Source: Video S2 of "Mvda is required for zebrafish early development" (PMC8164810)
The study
The authors inject one-cell zebrafish embryos with a splice-blocking morpholino (4 ng) against mvda, which encodes an enzyme of the mevalonate pathway and is the zebrafish counterpart of human MVD, a gene mutated in the skin disease porokeratosis. They compare these fish with fish injected with a standard control morpholino, looking at body form, skin, blood vessels and cell death.

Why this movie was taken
It is part of the basic description of live embryos at 2 days post fertilization. Two panels side by side, labelled control-MO (left) and mvda-MO (right), each show the tail of a living fish. The images appear to be plain transmitted light, with no fluorescent marker. Videos S1 and S2 share one caption, covering heartbeat and circulation in the caudal vein; the frames seen here show only the tail. Frame interval, playback speed and scale are not given, and no clock or scale bar is seen.

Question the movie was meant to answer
How does blood circulation in the caudal vein compare between control-MO and mvda-MO fish?

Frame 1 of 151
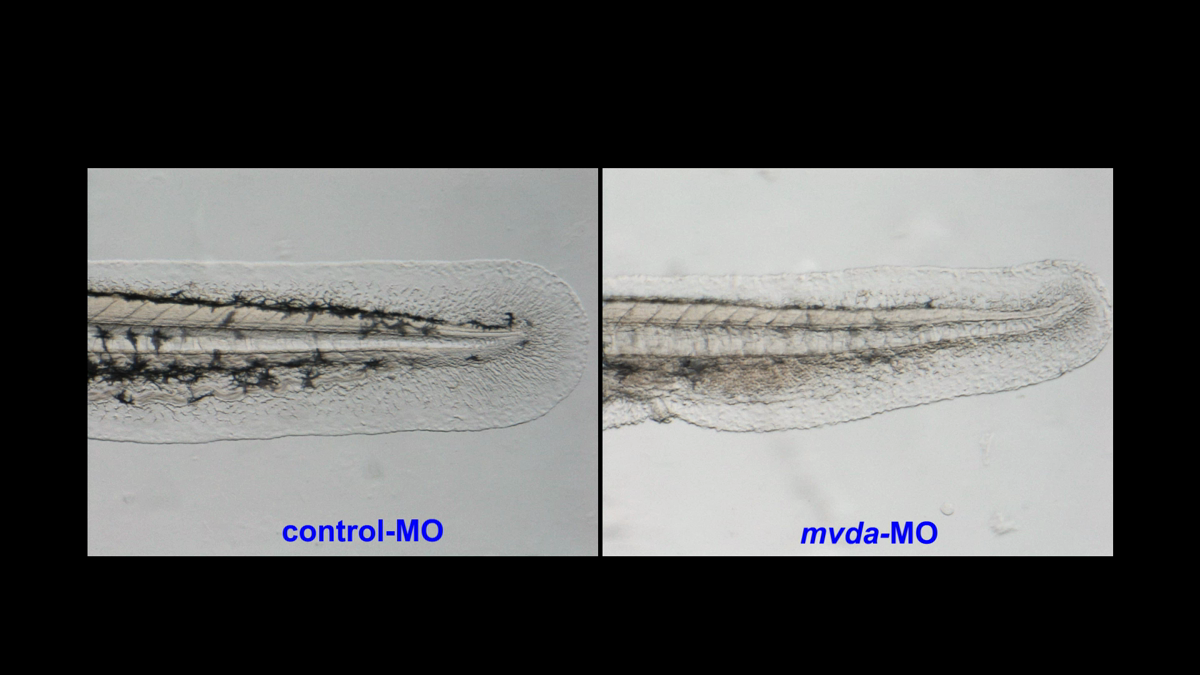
The tail of a 2-day zebrafish is a simple circulatory loop: the heart drives red cells out along the caudal artery beneath the notochord, and they turn near the tail tip and return through the caudal vein. At this age the vein is still partly a plexus, and its surrounding tissue houses blood stem cells. Since the tissue is transparent, moving erythrocytes can report flow without a label. Mvda helps make isopentenyl diphosphate, the precursor for cholesterol and for the lipid anchors of Rho-family GTPases; in other zebrafish work, blocking this pathway destabilizes vessels. The experiment asks whether its knockdown alters venous return.

The control tail has developed normally, with a straight axis, oblique somite boundaries, a broad smooth-edged fin fold and well-spread melanophores. Wavy channels below its ventral pigment stripe are probably caudal vein plexus. The mvda-MO tail bends dorsally at its tip, carries fewer or paler melanophores and has an uneven fin-fold margin, so the defect reaches beyond vessels, or development is delayed or morpholino toxicity contributes. A granular, tinted patch fills the tissue ventral to its notochord, where the vein lies; it could be pooled erythrocytes, though dense or dying tissue could look similar. A single frame cannot show flow in either fish.

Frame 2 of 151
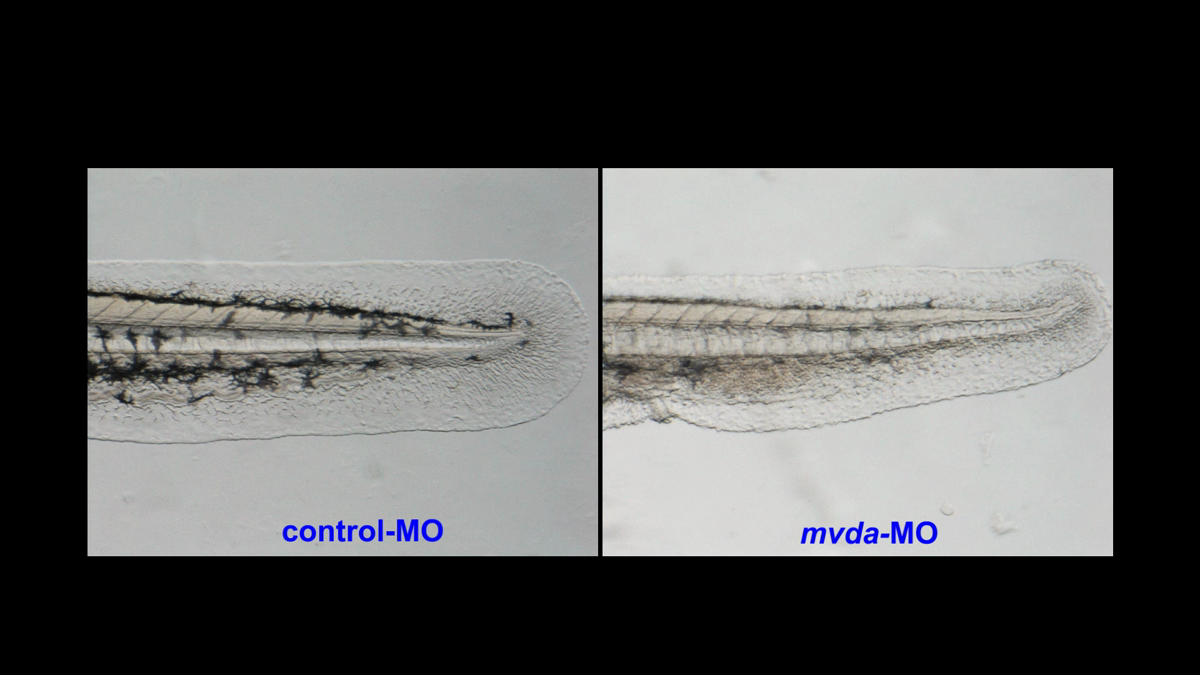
Neither fish has had time to change, because this frame repeats the first one exactly in both panels. The stillness therefore says nothing about muscle, heartbeat or blood flow in either fish, and the motionless granular tissue ventral to the mvda-MO notochord cannot yet be read as stalled blood. A healthy 2-day fish would be expected to have circulating erythrocytes in its caudal vein, and the control looks just as unchanged here. Flow has to be judged over a longer stretch, with the control showing what moving blood looks like under these conditions.

The mvda-MO notochord shows large, clear, partitioned cells almost to the bent tip, consistent with vacuolated cells that have inflated. The upward bend is therefore unlikely to reflect a wholesale failure of notochord formation, though a subtler axial defect remains possible.

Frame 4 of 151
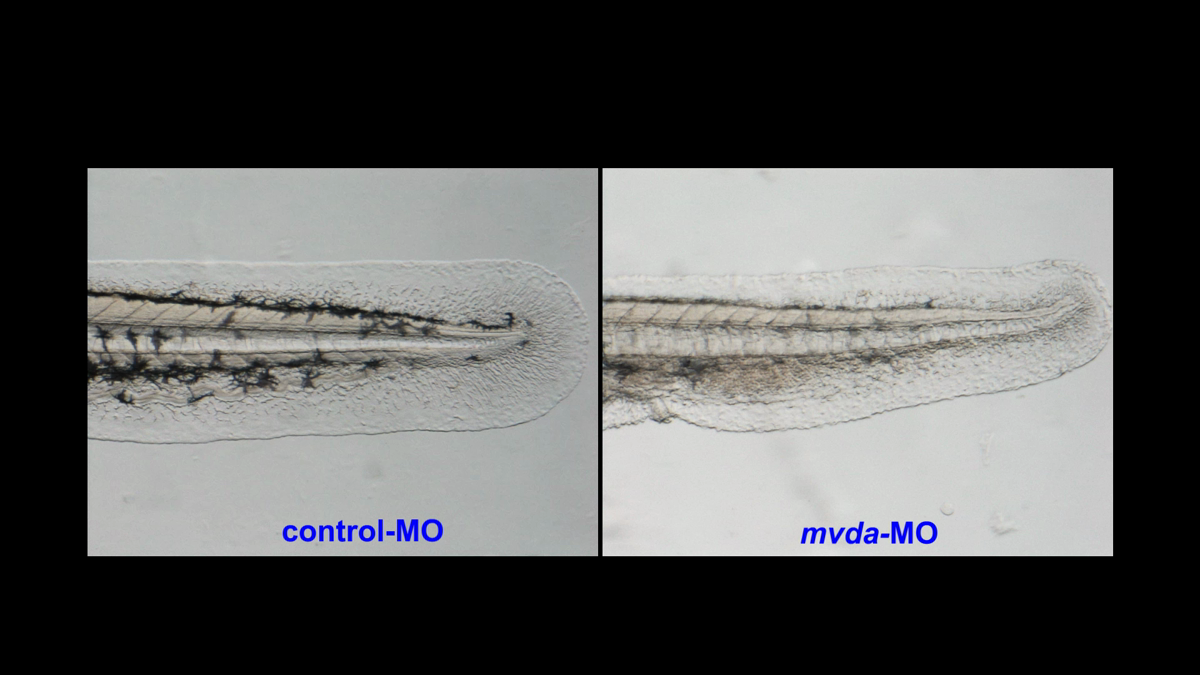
Blood is moving through the control tail. Erythrocytes replace one another along two paths: the caudal artery, in the strip just beneath the notochord, and the winding plexus channels ventral to the pigment stripe. The two paths join at a hairpin turn well short of the notochord tip, so this is one continuous loop, out through the artery and back through the vein. The vessel contents change several times more than the fin fold, and the neighbouring melanophores, notochord and fin-fold edge stay in place. A body twitch would have moved all of these together. No single cell can be followed, so neither direction nor speed can be read yet.

The mvda-MO fish cannot be compared over this step, because its panel still repeats the opening image while the control panel has moved on. The unchanged granular tissue ventral to its notochord is therefore no sign of stalled blood so far. If it is pooled blood, the test is whether it stays still once the panel advances.

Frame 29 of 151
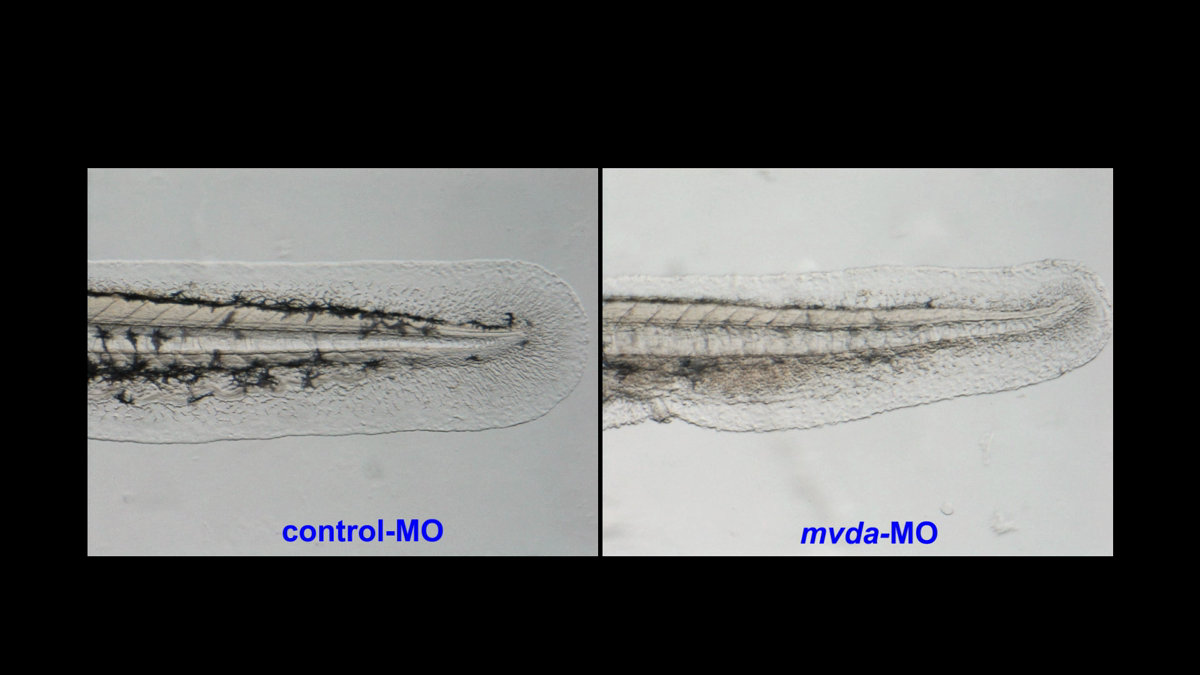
The control fish perfuses its whole tail circuit. Erythrocytes keep turning over in the caudal artery beneath the notochord, round the distal hairpin and through the plexus channels, which hold their course and width while the adjoining melanophores stay put. Fine intersegmental vessels climbing dorsally between the somites also carry passing cells, more sparsely, so the arterial loop is already feeding the trunk wall. Oblique somite boundaries cross the strip beneath the notochord, so ventral muscle overlies the artery, but the change there is far above that of the dorsal muscle and must come mainly from blood. The channel contents look smooth and streaked in turn, as fast erythrocytes would if they blurred during each exposure.

The mvda-MO panel is now advancing, and its fish shows no such turnover. The tinted granular patch keeps the same extent and coarse texture, changing no more than the image background. Persistent grains would suit stagnant, packed erythrocytes, probably because venous return is poor or vessels have leaked. Dense non-vascular tissue could look the same, so the identity of the patch remains an inference.

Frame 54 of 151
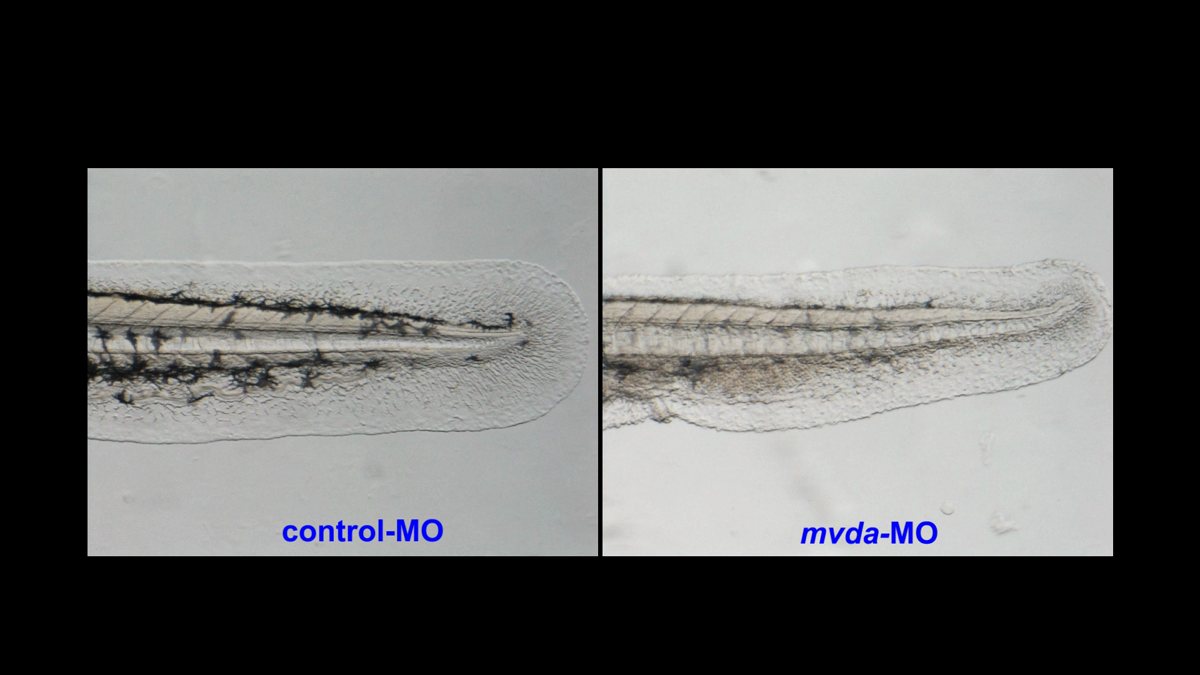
The control fish continues to perfuse its caudal artery, plexus and intersegmental vessels. The winding channels ventral to the pigment stripe held a smooth tinted band one frame before and now contain sharper curved streaks running along their length, while the melanophores beside them and the fin-fold edge have not moved. Erythrocytes are passing through and being replaced, and the turnover in these vessels is several times that of the fin fold. The arterial strip sharpens with the vein at this step. Cells look sharper when they move more slowly during an exposure, so this alternation would suit flow that speeds and slows with the heartbeat.

The mvda-MO fish shows no comparable turnover in either the arterial or the venous position. Its granular ventral tissue keeps the same outline and coarse texture, so if this is blood, it probably pooled before recording and is neither draining nor visibly spreading. The absence of arterial movement as well means that the failure is not confined to venous drainage: little or no blood seems to be arriving. With the heart out of view, weak pumping, blocked or malformed channels, and leakage cannot be told apart.

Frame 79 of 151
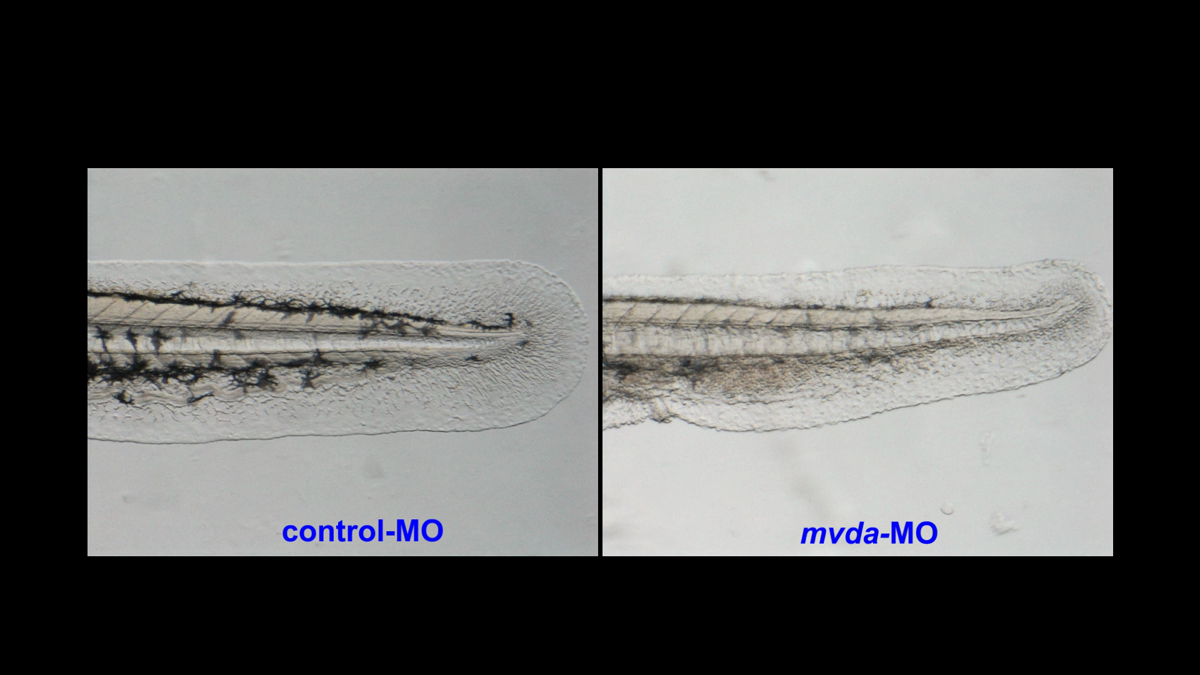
The control fish maintains a directed circulation in a steady state. Over the recording so far, erythrocyte patterns in the artery shift toward the tail tip and those in the distal vein shift back toward the body, each by about one somite length per new frame, as the two limbs of a loop should. The speed is only a rough guide, because cells are barely tracked from one frame to the next. The plexus channels neither widen nor silt up, so venous drainage is keeping pace with arterial supply. Artery and vein sharpen and blur together while the fin fold does not, which points to pulsatile flow rather than a video-coding rhythm. Repeated frames and an unknown frame interval still make a heart rate unsafe.

The mvda-MO patch has neither drained nor spread. Its brownish tint is redder and less yellow than the muscle, as in the blood-filled control channels, which suits haemoglobin in packed erythrocytes, and its persistence favours a standing pool over a passing surge. Whether those cells lie inside a dilated plexus or have leaked out needs an endothelial marker.

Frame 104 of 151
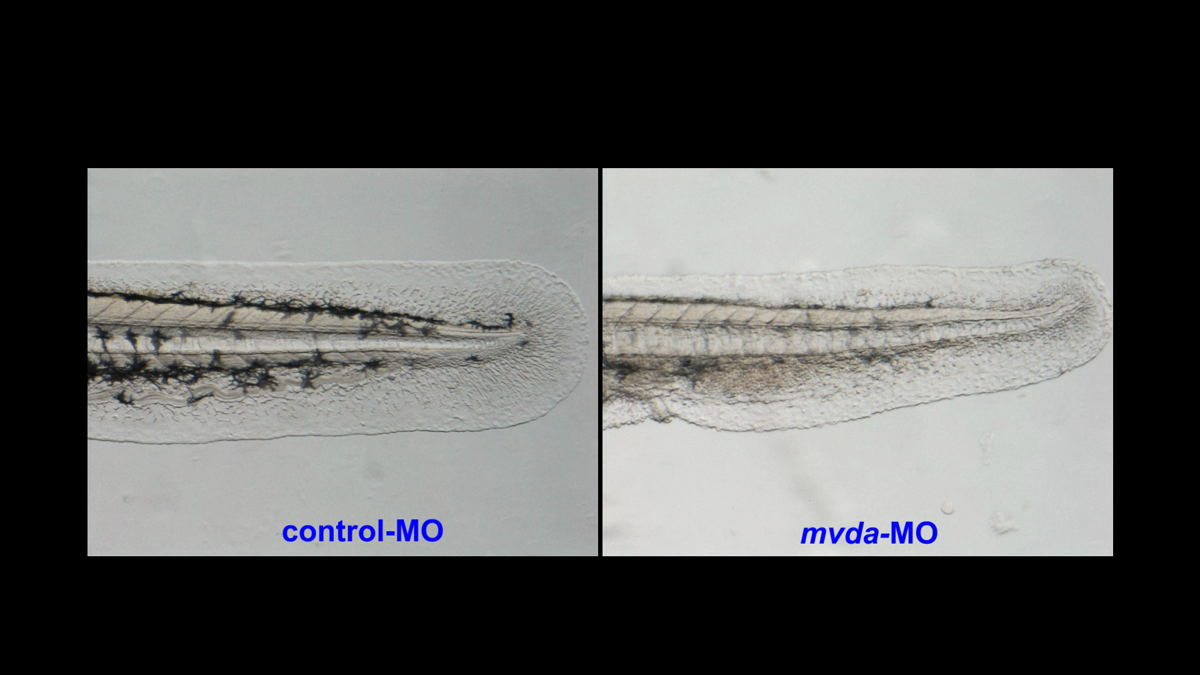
The control fish is still in the same circulatory state. Its artery and plexus channels keep their course and width, and their contents keep varying between smooth and streaked while the adjoining melanophores hold still. Cells also continue to pass up the intersegmental vessels. Erythrocytes are continually being replaced without accumulating.

The mvda-MO patch has not drained or spread, so nothing here suggests that venous return is recovering or that fresh bleeding is under way. Its position helps with identification: the main part lies just behind a notch in the ventral fin fold, probably the vent, and narrows toward the tail tip, as the caudal vein plexus normally does. That favours erythrocytes held within or beside the plexus. Other zebrafish with a poorly formed plexus also accumulate red cells there (PMC7653363), but the blood-forming tissue has a similar position and could also look dense. The control vent is out of view, so the two fish may be shown at slightly different axial levels, which makes comparing vein width unsafe.

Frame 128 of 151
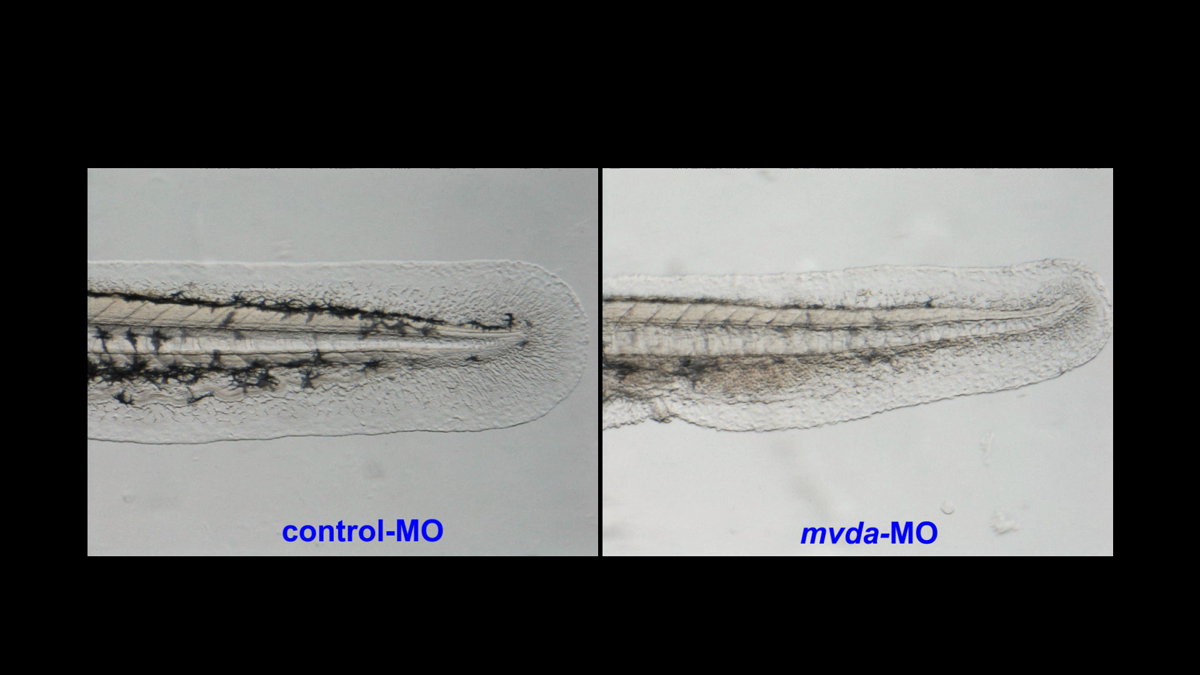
The control fish is still perfusing its tail in the same steady state. The artery, hairpin turn and plexus channels hold their course and width while their contents vary between smooth and finely streaked, and neighbouring melanophores stay fixed, so erythrocytes are being replaced without accumulating.

The mvda-MO tissue has neither cleared nor spread, which argues against a brief pause in flow during this recording. Similar brownish tissue also lies in front of the presumed vent, partly covered by melanophores, and it is equally still. If both are blood, erythrocytes may also be held up toward the posterior cardinal vein, into which the caudal vein drains. Together with the motionless arterial position beneath the notochord, that points to weak pumping or a more proximal obstruction rather than a purely local tail defect. That is a guess, since gut and the end of the yolk extension also lie there and could look dense.

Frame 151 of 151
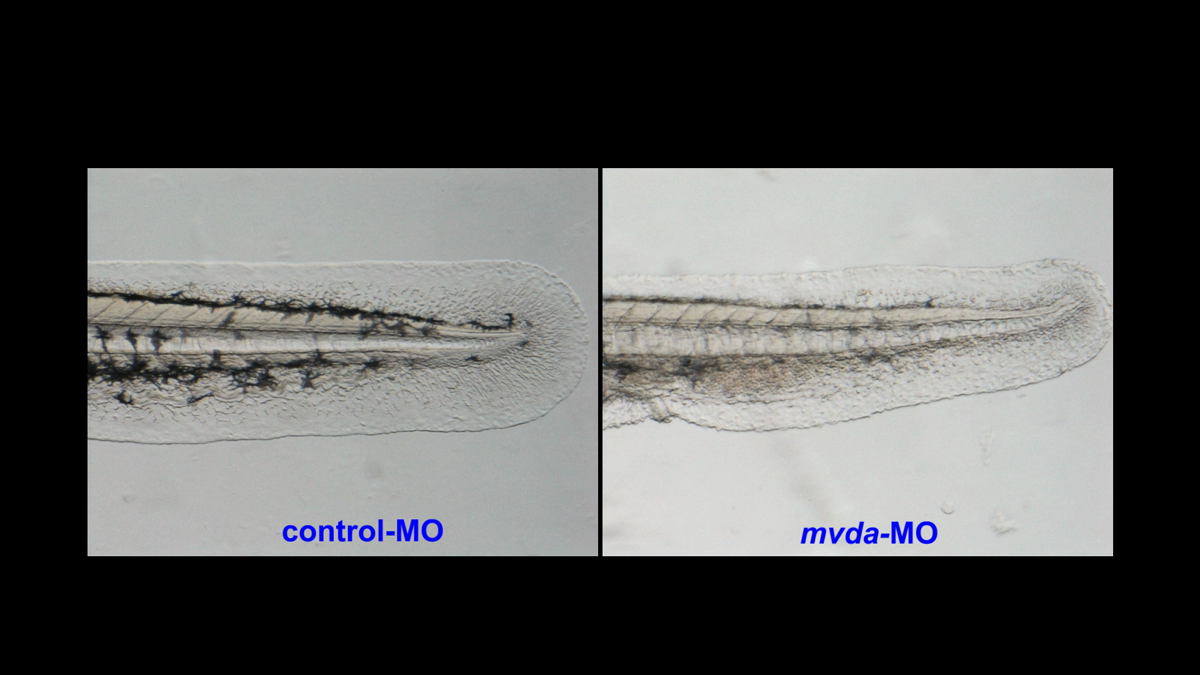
The control fish ends the recording still perfusing its tail. The contents of its plexus channels shift from a smooth band to finer lengthwise streaks while the melanophores beside them stay fixed, and the strip beneath the notochord becomes more streaked at the same step, so artery and vein change together, as a shared pulse would make them. Fewer cells pass up the intersegmental vessels than earlier, although the main loop is undiminished, so these small side branches fill intermittently. Erythrocytes are arriving and draining in balance, since the channels have not filled or widened.

The mvda-MO tissue ventral to the notochord has kept its extent and coarse, tinted grain throughout. Apart from a slight drift shared with the rest of the tail, its grains stayed in place, with no stream in the artery, vein or intersegmental positions. The movie therefore supports brisk flow in the control and arrested flow, probably with pooled erythrocytes, after mvda knockdown. It cannot show whether loss of mevalonate products weakened the vessel walls or the heart, or whether developmental delay or morpholino toxicity contributed. An erythrocyte and endothelial double reporter, the heartbeat, and mvda mRNA rescue would help separate these.

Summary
In a 2-day zebrafish tail, the heart drives erythrocytes out through the caudal artery, and the caudal vein plexus drains them back. The control fish kept this loop running throughout. Erythrocytes turned over in the artery beneath the notochord, round a hairpin well short of the notochord tip, and through plexus channels ventral to the pigment stripe, while at least three intersegmental vessels carried sparser cells. Vessel contents changed about five to eight times more per frame than the fin fold. Patterns moved tailward in the artery and bodyward in the distal vein, roughly one somite length per new frame. Artery and vein sharpened and blurred together, which fits pulsatile flow, but repeated frames and an unknown interval prevent a heart rate. The channels neither filled nor widened, so supply and drainage balance.

The mvda-MO fish showed no movement above the image background in the arterial, venous or intersegmental positions. Its coarse, reddish-brown patch kept its extent and grain to frame 151, apart from a slight drift shared with the whole tail. This probably represents pooled erythrocytes that formed before recording.

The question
The control fish circulates blood through its caudal vein throughout. The mvda-MO fish has no detectable flow there, or in its caudal artery. The movie answers this well for these two fish: the same motion measurement reveals the whole loop in the control and nothing in the morphant, and the patch texture at frame 5 still matches frame 151. Frames 1–4 of the mvda-MO panel are copies and carry no evidence. Very slow creep or cells too faint to resolve are not excluded. The missing arterial flow makes an isolated venous block less likely. In the companion Video S1, an mvda-MO heart still beats, yet it looks pale and no blood movement is detectable along its trunk, whereas the control heart is reddened by blood. Ineffective pumping, too few circulating erythrocytes, a blocked or malformed circuit and leakage remain alternatives, as do delay and morpholino toxicity. One fish per group is shown, possibly at different axial levels.

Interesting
1. A beating but pale heart in Video S1 and a standing, tinted patch in this tail suggest that erythrocytes formed but are trapped outside the circuit. Similar brownish tissue in front of the presumed vent may mean they are held up along the whole venous return. Red cells also collect in the caudal plexus when slc39a5 is knocked down (PMC7653363). Confidence is moderate at best, because the videos may show different fish and gut or yolk extension could look similar. An erythrocyte and endothelial double reporter, imaged with the heart, would test it.

2. The plexus itself may be malformed. HMG-CoA reductase, which supports RhoA geranylgeranylation, is reported to regulate caudal plexus formation, and blocking Rho kinase disturbs it (PMC8564058). No vessel wall is visible here, so this is a guess. Loss of flow could also prevent remodelling. Geranylgeranyl pyrophosphate or cholesterol rescue and an endothelial reporter would separate cause from consequence.

3. The mvda-MO fish has fewer or paler melanophores, an uneven fin-fold margin and a dorsally bent tail tip, although large, clear notochord cells persist. Video S1 also shows a smaller eye and larger yolk, so general delay or toxicity may explain part of this. Reduced neural-crest survival or weakened fin-fold epidermis is possible. The differences are clear in this pair, but not their cause. Stage-matched controls, cell-death staining, mvda mRNA rescue and a genetic mutant would help.

